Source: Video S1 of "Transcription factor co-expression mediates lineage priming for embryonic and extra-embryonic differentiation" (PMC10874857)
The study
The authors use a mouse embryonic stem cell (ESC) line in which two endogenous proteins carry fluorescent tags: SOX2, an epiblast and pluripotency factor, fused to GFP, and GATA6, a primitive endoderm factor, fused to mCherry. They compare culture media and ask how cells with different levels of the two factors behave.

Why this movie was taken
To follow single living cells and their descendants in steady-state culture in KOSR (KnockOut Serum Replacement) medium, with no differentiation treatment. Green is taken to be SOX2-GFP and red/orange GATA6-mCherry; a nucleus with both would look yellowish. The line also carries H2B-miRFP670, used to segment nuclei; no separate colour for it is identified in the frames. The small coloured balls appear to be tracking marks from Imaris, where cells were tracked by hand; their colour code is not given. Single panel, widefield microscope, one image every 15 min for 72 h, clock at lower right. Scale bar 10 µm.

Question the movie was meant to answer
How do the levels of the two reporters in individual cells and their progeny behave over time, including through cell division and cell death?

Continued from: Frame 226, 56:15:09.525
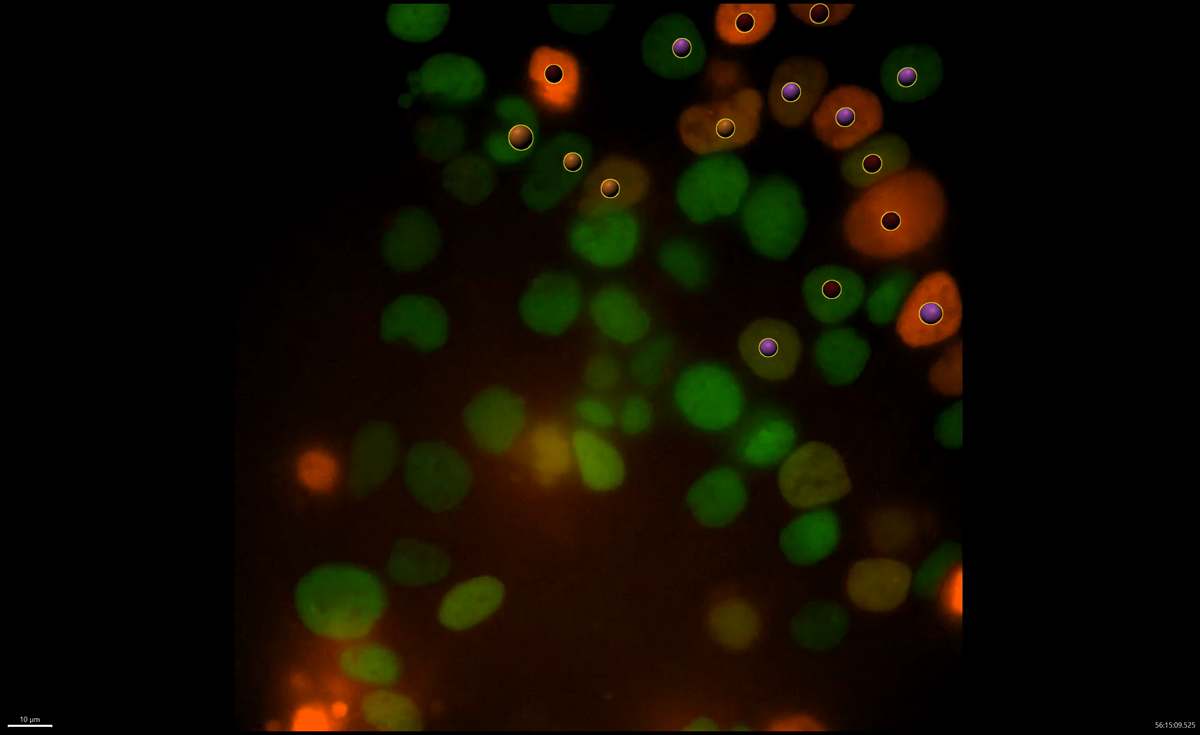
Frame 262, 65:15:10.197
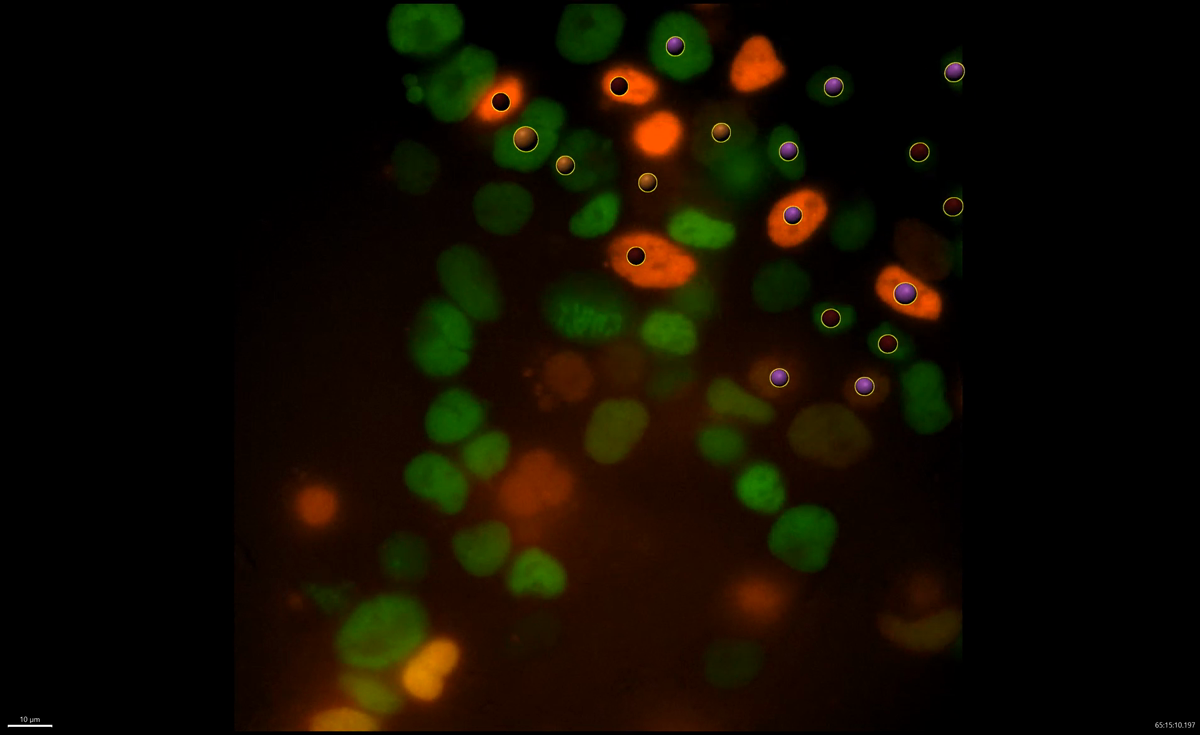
Both states are proliferating, and GATA6-leaning cells can still return to SOX2. The large tracked GATA6-high cell had two GATA6-high daughters by 57:00, confirming its suspected mitosis. Three more tracked GATA6-high cells divided, by 59:30, 61:15 and 62:15; the third had intensified GATA6 before stretching into a haze at 60:45. All gave GATA6-high daughters.

One tracked cell, GATA6-dominated and nearly SOX2-negative at the start, lost GATA6 and regained SOX2 over about eight hours before dividing after 64:30. A mixed neighbour and a weakly mixed one also became SOX2-dominated before dividing; their daughters are small and dim. Another mixed cell gained GATA6 first and gave dim, GATA6-leaning daughters. Drift within a cycle, then inheritance, thus runs in either direction, and moderate GATA6 does not mean commitment.

The crescent cell's two mixed granddaughters faded in both reporters, through lower levels or defocus, while their SOX2-high relatives persist. The bright central nucleus condensed by 57:30 and gave two SOX2-positive daughters by about 60:00. The cell below it became mottled near 58:30, reached prometaphase at 60:45 and had divided by 62:15, so the earlier suspicion was premature. A SOX2-high cell now shows rods typical of prometaphase.

The blebbed body descended from the bright SOX2 pair became a lobed clump that lost its GFP but kept mCherry. This probably reflects death, with mCherry known to resist acidic degradation better, rather than GATA6 conversion.

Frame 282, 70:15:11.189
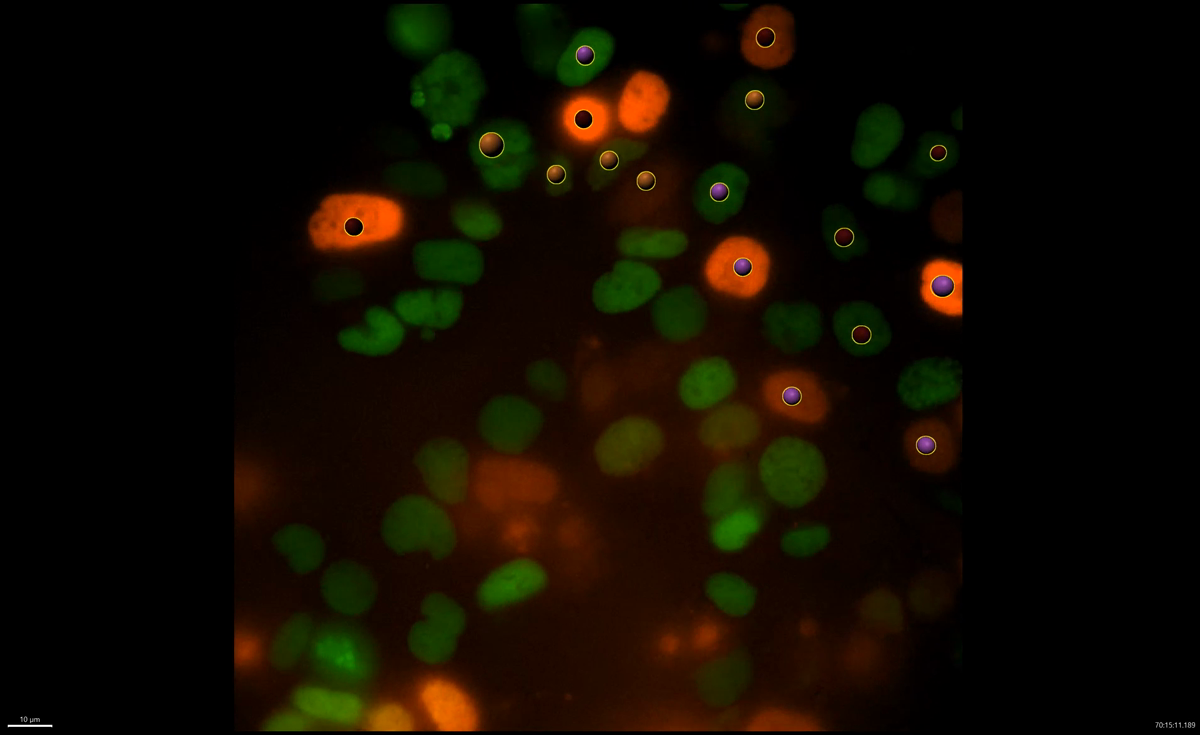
The culture's opposing states are being rebuilt after division rather than reset by it. The two tracked, GATA6-leaning daughters that were dim at 65:15 brighten in GATA6 while staying SOX2-poor: one roughly doubles in five hours, the other rises by less than half. That fits renewed synthesis after mitosis, though refocusing may contribute. The other young tracked pair regained nuclear SOX2 within about half an hour, then held it or dimmed as nuclei enlarged, without gaining GATA6.

SOX2-high cells keep cycling: the prometaphase cell had separated its chromosomes by about 66:00 and formed two SOX2-positive nuclei by 67:00. A second cell condensed by 66:45 and had daughters by about 68:45, and a third, with scattered rods at 69:15, by 70:15. Another, hazy or rounded for about four hours, now shows a SOX2-bright bar, perhaps a slow metaphase. A dim tracked cell of the crescent family produced two dim, mixed daughters by 68:45.

A large untracked mixed nucleus turned SOX2-dominated without visible division: its SOX2 about tripled while GATA6 fell slightly, another reversal. GATA6-high states are not constant either: one tracked cell dims by about a third, while another, elongated, migrates roughly 60 µm past SOX2-high neighbours in five hours. The lobed mCherry clump never regains SOX2 or forms nuclei, supporting death.

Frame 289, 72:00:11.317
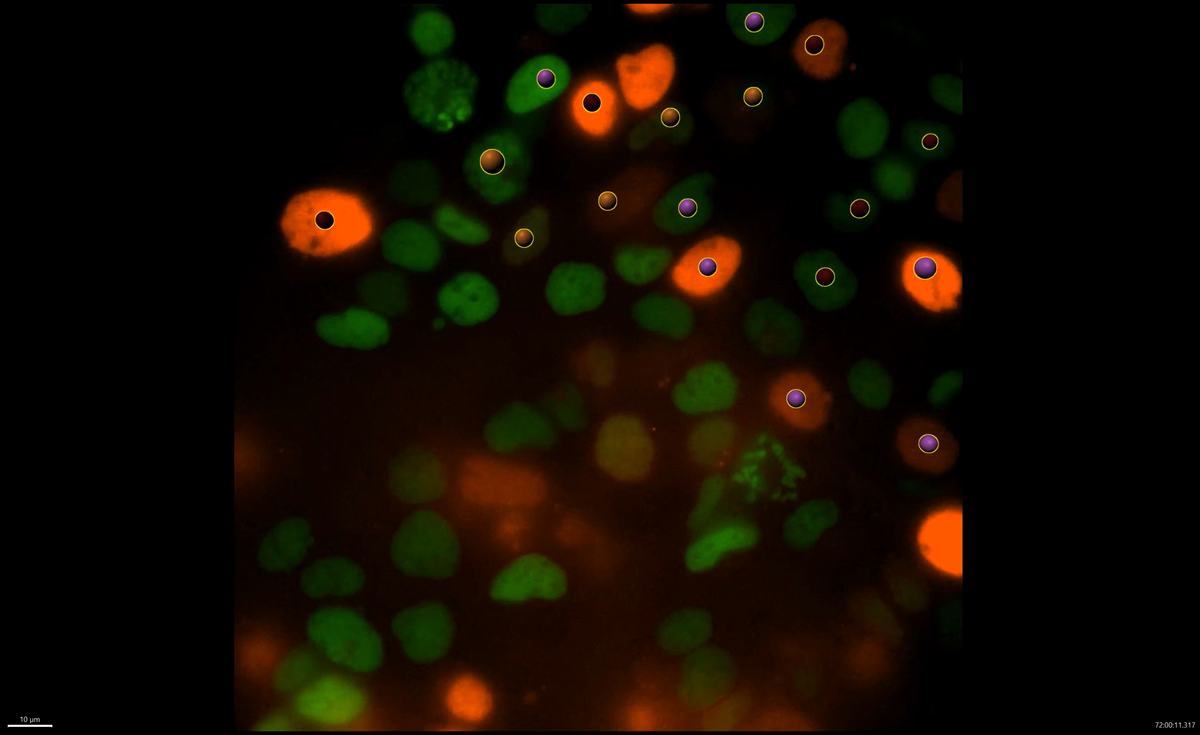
The SOX2-high compartment keeps cycling while tracked GATA6-high cells hold their state to the end. The large SOX2-positive nucleus below the mixed cells, itself recently mixed, becomes coarsely mottled by 71:30, then a ring of SOX2-decorated rods at 72:00, consistent with prometaphase. Another SOX2-high cell condenses by 70:30 and is probably the source of two SOX2-positive nuclei near the field edge now. A third aligns a SOX2-bright plate by 70:45 and by 71:15 has one re-formed nucleus; its sister is not seen.

A GATA6-rich, still SOX2-positive cell at the edge also enters mitosis: from 70:30 to 71:15 bright chromosomes, first scattered and then in a plate, stand out in a GATA6-filled cell, and a compact body remains afterward. As before, SOX2 marks its chromosomes more sharply than GATA6 does.

The suspected slow metaphase gives one large SOX2-positive nucleus after 71:00. A sister hidden over the adjacent mixed nucleus, or mitotic exit without division, could explain this. A granular SOX2-positive nucleus carries several rounded globules that persist for hours, suggesting blebs or micronuclei; death is unproven.

The tracked GATA6-high cells stay SOX2-poor, and the bright newcomer at the field edge migrated in rather than switching. Across the movie, states usually pass to daughters at division but can drift either way over hours.

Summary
SOX2 and GATA6 belong to opposing networks, and these ESCs behave as a mixed, renewing population. SOX2-high cells divided throughout, and SOX2 stayed on their chromosomes and reached both daughters (38:45–39:15, 72:00). Against this background, individual cells drifted over hours. The tracked cell crescent-shaped at 0:00 became mixed by 13:00, at first adding GATA6 while total SOX2 hardly changed. SOX2 then collapsed around its mitosis, leaving two GATA6-high daughters by 20:30. One very probably died at 38:45, its sister by 41:15. The later "crescent cell" is a different cell, the bent daughter of the first mitosis; its family stayed SOX2-high until about 50:30, when some branches became mixed. Other cells gained GATA6 at 31:00–34:00 and 42:30–46:00, while some mixed cells returned towards SOX2 by 46:00 and 65:15, including one that had been GATA6-dominated and nearly SOX2-negative at 54:00–56:00. By 72:00, the two other original tracked families contained both SOX2-dominated and GATA6-dominated cells. Transitions came cell by cell, without added signal, as mutual antagonism would permit but this movie does not test. Interconversion of epiblast-like and endoderm-primed ESCs is known (PMC5056788). Brief field-wide mCherry rises (0:30, 3:45, 39:00, 56:00) were artefacts.

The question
Largely answered in kind, not in rate. Reporter levels are usually passed to both daughters but are not fixed. GATA6 rose before division and was shared by sisters at 16:00–20:30 and 31:00–34:30; SOX2-high divisions repeatedly gave SOX2-positive daughters. States also changed without division (4:00–13:00, 42:30–46:00), reversed (46:00, 65:15), or diverged between sisters (47:30–55:00). Division therefore mostly transmits a state, although SOX2 loss was fastest around one mitosis.

Death is visible in a few cells, mostly mixed or GATA6-high: fragmentation at 31:15, 38:45 and 55:30, and a rounded mixed cell that lost its SOX2 at 39:15 after about five hours. Two bright SOX2 sisters also degenerated after 49:00, one keeping mCherry as GFP vanished. Yet many GATA6-high cells survived and divided (47:30–49:00, 57:00–62:15). Cell exits, defocus and uncorrected display intensities prevent estimating death or switching rates.

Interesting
1. In mitotic cells carrying both factors, SOX2 concentrates on chromosomes while GATA6 fills the cell more evenly (18:15, 34:00, 49:00, 70:45). SOX2 is known to stay on mitotic chromosomes in live ESCs, as do most factors tested (PMC5156526), so GATA6 might be a weaker binder. SOX2 retention is fairly certain, the contrast only moderately, since the display mixes two channels. Confocal imaging with H2B-miRFP670, then mitosis-specific degradation of each factor, would test it.

2. Some GATA6-high cells travel far past SOX2-high neighbours, one by about 60 µm in five hours (65:15–70:15). This could reflect altered adhesion, resembling primitive endoderm sorting. Confidence is low to moderate, because few cells were followed and mixed cells also move. Compare track speeds by reporter level, and induce GATA6 while measuring E-cadherin and motility.

3. Several mixed or GATA6-high cells rounded up like mitotic cells and broke down without clear daughters (29:30–31:15, 34:00–39:15, 36:45–38:45, 39:45–41:15). Holding both programmes might make mitosis error-prone, or rounding might simply precede death. The rounding and break-up are clear, the cause is unknown, and one SOX2-high cell also stayed in mitosis about 2.5 h (32:30–35:00) and survived. H2B, lamin and cleaved-caspase imaging would separate mitotic arrest from apoptosis, and would also identify the satellite bodies beside some SOX2-positive nuclei.

